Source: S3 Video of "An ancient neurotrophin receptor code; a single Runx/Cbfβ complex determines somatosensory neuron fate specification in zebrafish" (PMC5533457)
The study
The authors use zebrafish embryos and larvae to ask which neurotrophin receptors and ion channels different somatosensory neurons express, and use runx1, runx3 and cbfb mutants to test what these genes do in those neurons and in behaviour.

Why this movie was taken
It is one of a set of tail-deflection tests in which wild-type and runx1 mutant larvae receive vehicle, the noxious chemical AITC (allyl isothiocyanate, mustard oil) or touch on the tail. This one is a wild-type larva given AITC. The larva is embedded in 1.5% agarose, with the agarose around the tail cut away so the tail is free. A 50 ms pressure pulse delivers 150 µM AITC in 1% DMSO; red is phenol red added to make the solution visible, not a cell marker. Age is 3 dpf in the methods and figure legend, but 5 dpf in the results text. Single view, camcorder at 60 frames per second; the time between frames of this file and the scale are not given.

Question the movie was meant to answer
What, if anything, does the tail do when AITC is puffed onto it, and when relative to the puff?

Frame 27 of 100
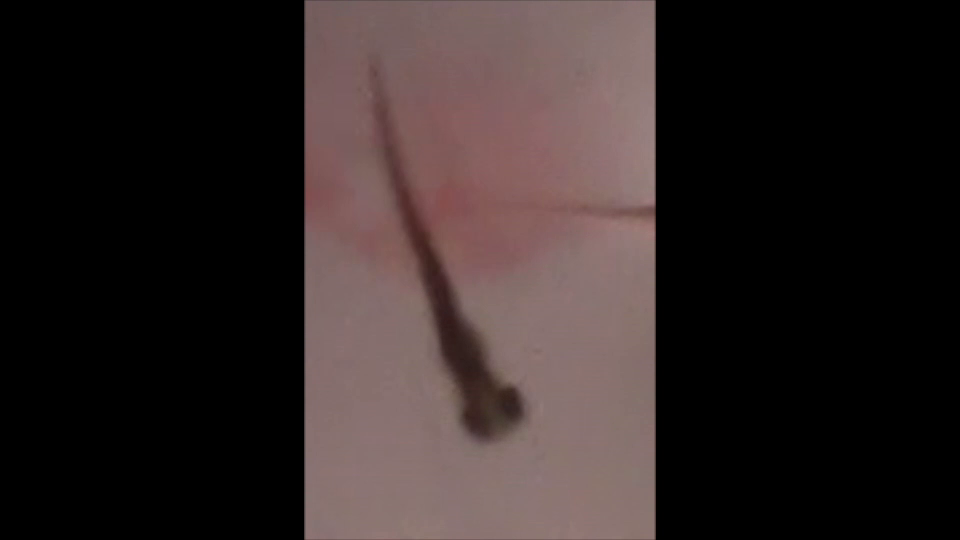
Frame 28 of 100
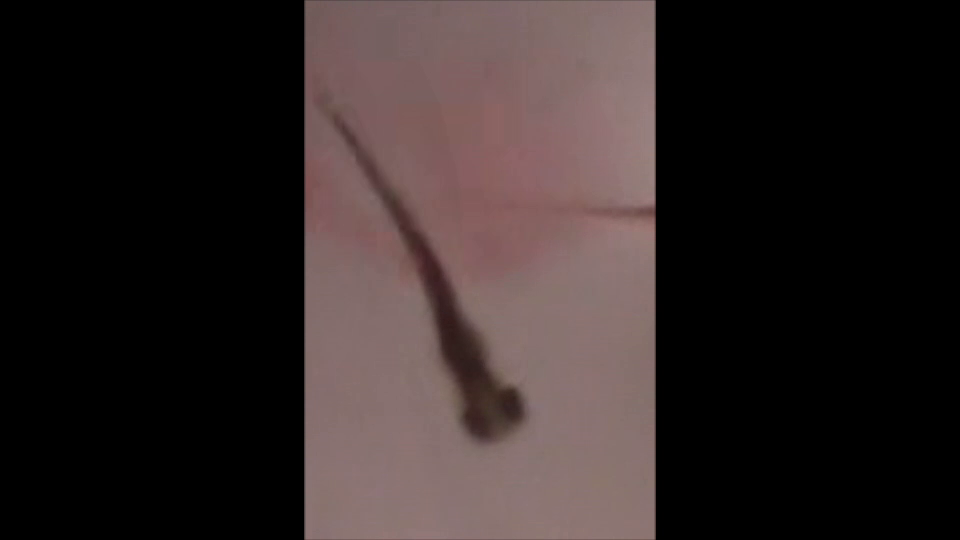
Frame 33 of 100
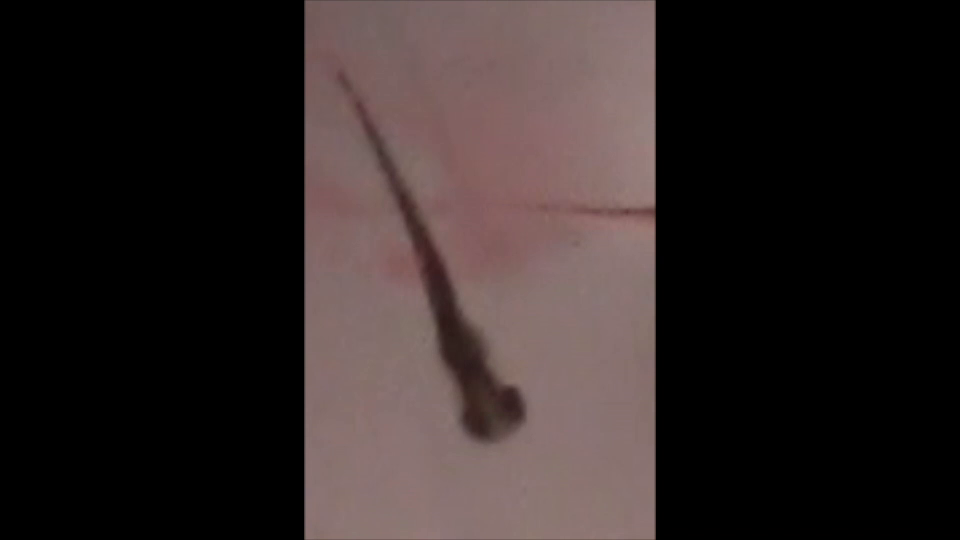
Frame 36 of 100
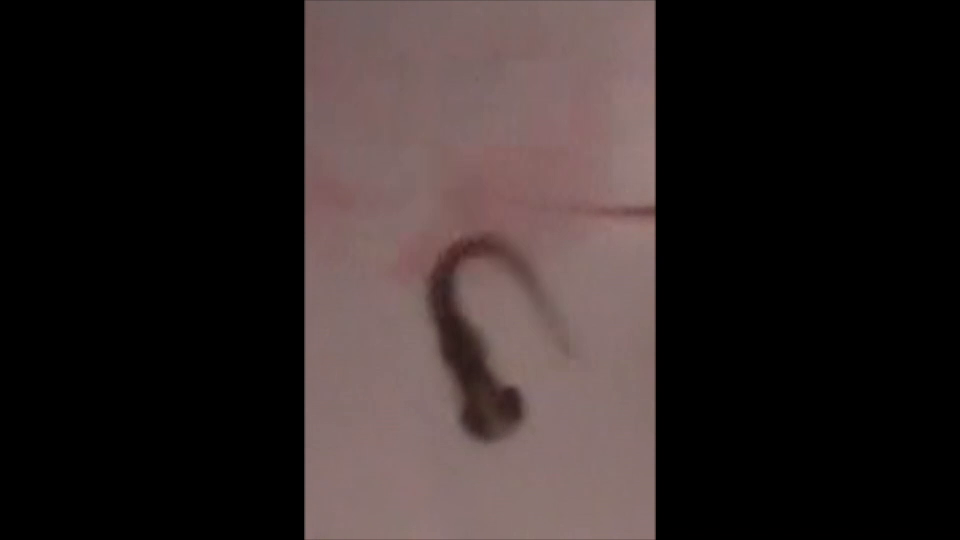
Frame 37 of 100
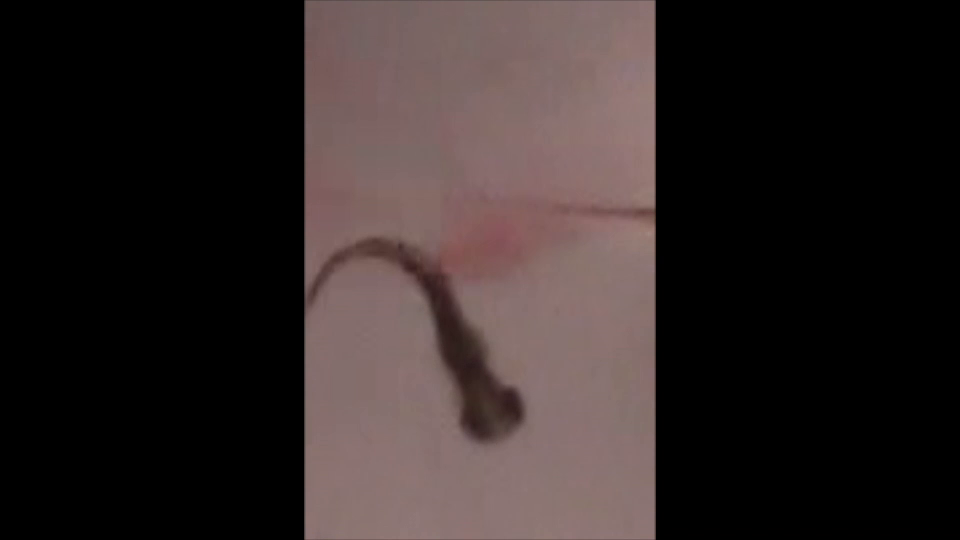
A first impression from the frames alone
The tail is pushed one way, then makes its first visible active bend the other way, toward the irritant source, after a lag of nine file frames. Seen: the tail is displaced away from the pipette at 27-29, springs about two-thirds of the way back by 33, and at 36 is a hairpin toward the pipette. The jet cannot produce that direction. Established elsewhere: an escape from a one-sided touch usually starts with a bend away from the touch, and AITC can open TRPA1 in skin sensory endings. Inference: the delay and 'wrong' direction suit a slower chemical input that reached both sides and carries little side information. They would also suit stretch-sensitive neurons responding to the imposed bend, or a first away-bend hidden in the repeated images at 34-35. Most single-frame steps here are large, so a hidden bend is a real possibility.

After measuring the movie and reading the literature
Irritant-puffed fish tail first seen bending toward puff
In one zebrafish larva (1 of 1 filmed) a puff of mustard oil pushed the tail away, and six to nine file frames later the first active bend caught on film was a hairpin back toward the pipette, but repeated images hide the start and the irritant dye already lay on both sides of the tail.

The start of this bend was not recorded, so whether it is truly the first cannot be tested. What can be said concerns one event in one larva.

A puff of mustard oil hits the free tail from the right. The tail is pushed left from frame 27, by at least 80 px at frame 29, and recovers about 70% by 33. At 36 it is a hairpin toward the pipette, and at 37 it bends the opposite way. Frames 34 and 35 are copies of 33, part of repeats every 17 frames, so the bend began 6 to 9 file frames after the push.

Could a bend away be hidden there? At 36 the dye streak left of the tail is unchanged and a lower patch has shifted 9 px rightward, as a single rightward sweep would give. But this test is weak. After the visible leftward sweep at 37 the streak fades over three frames rather than at once, and the patch that seemed wiped out was partly covered by the tail and returns at 40. A hidden bend keeps about a third of the probability. A pasted block in frame 3 copies frame 44, but the dye sequence puts frame 36 in its place.

In 2 of 2 touch movies the first visible bend is away from the probe, though the probe may itself push the tail. In 3 of 3 other puff movies there is no active bend. The mutant given AITC is pushed about 47 px and drifts back, which argues, incompletely, against stretch as the cause. Vehicle pushes were far smaller, about 11 px or none visible, so those controls are not matched.

The first reader missed that, in this movie alone of the four puff movies, red solution lay on both sides of the tail beforehand (14 left, 25 right, noise 0.9). Red in projection need not mean skin contact, and the tail stayed still in it. Still, the stimulus cannot be treated as one-sided, which makes the 'wrong' direction less surprising.

The paper's Fig 9G counts deflections only; side and latency were not found. The nearest paper, PMC4904276, shows ipsilateral turns after single Rohon-Beard cell stimulation and contralateral turns after multi-cell stimulation or touch. Left as new is one toward-bend after a chemical.

Conclusion: the sighting is real, 1 of 1. It is most likely an ordinary AITC response with a weakly set side; the cause is untested. Deciding needs high-speed video, puffs from both sides, no prior leakage and displacement-matched vehicle.

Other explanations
1. Hidden first bend away in the interval repeated at 34-35, with frame 36 the counter-bend: about 33%. For: the side reverses between 36 and 37, so one missing image can hide a half-beat; the left streak fades over 37-39 rather than at once, so a brief sweep might leave it. Against: streak unchanged and patch drawn rightward at 36.
2. Stretch or flow response to the imposed bend as sole cause: about 10%. For: this push (at least 80 px) far exceeds vehicle pushes (about 11 px in S2 at row 40; none visible in S1), so vehicle is not matched. Against: one mutant pushed 47 px made no active bend, though mutants respond to touch; but 47 is less than 80, so this is partial. In S6 the first bend comes about two frames after probe and tail overlap.
3. A true same-side reflex to weak or few-neuron input: about 12%. For: single Rohon-Beard cell stimulation gives ipsilateral turns. Against: wide exposure should recruit many neurons.
4. Spontaneous movement: about 3%; no swimming in the 26 frames before the push.
5. Out-of-order frame: under 1%, from the dye sequence, although frame 3 shows pasting.

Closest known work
Nearest opened: PMC4904276 (passages): head-embedded, tail-free zebrafish at 30-34 hpf. Single Rohon-Beard photostimulation began turns on the ipsilateral side in 74 of 90; touch was contralateral in 8 of 8, multi-cell stimulation contralateral. Same: trunk sensory input can give a first bend toward the stimulated side; touch bends away. Differs: light on single cells, younger, about 30 ms latency (slow type about 80 ms). Left as new: a toward-bend after a chemical puff, in one larva, with onset unseen.
PMC5912907 (passages opened): AITC and TRPA1 in zebrafish; no tail puff or bend side in what I read.
PMC4179717 (abstract only): Rohon-Beard to CoPA pathway gives contralateral flexion to touch.
PMC5605526 (abstract only): light-gated Trpa1b; no bend side in the abstract.
PMC5499942 (abstract only): mechanosensory feedback during escapes.

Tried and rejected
Automatic tip tracking lost the faint tail tip in several frames; row-wise midlines were used instead. Probe tracking in S5/S6, meant to show whether repeats replace lost time, failed. The S1 midline was unreliable, so only the absence of a visible push is used. A row-wise midline for the first touch bends also failed because it caught the probe, so those directions are read by eye. My first claim that the sweep at 37 wiped out the lower left dye patch was withdrawn: much of it was tail cover and the patch returns at 40. The dark curve in frame 3 is a copy of frame 44, not an earlier response. Absolute latency was not computed, as the frame interval is unknown.

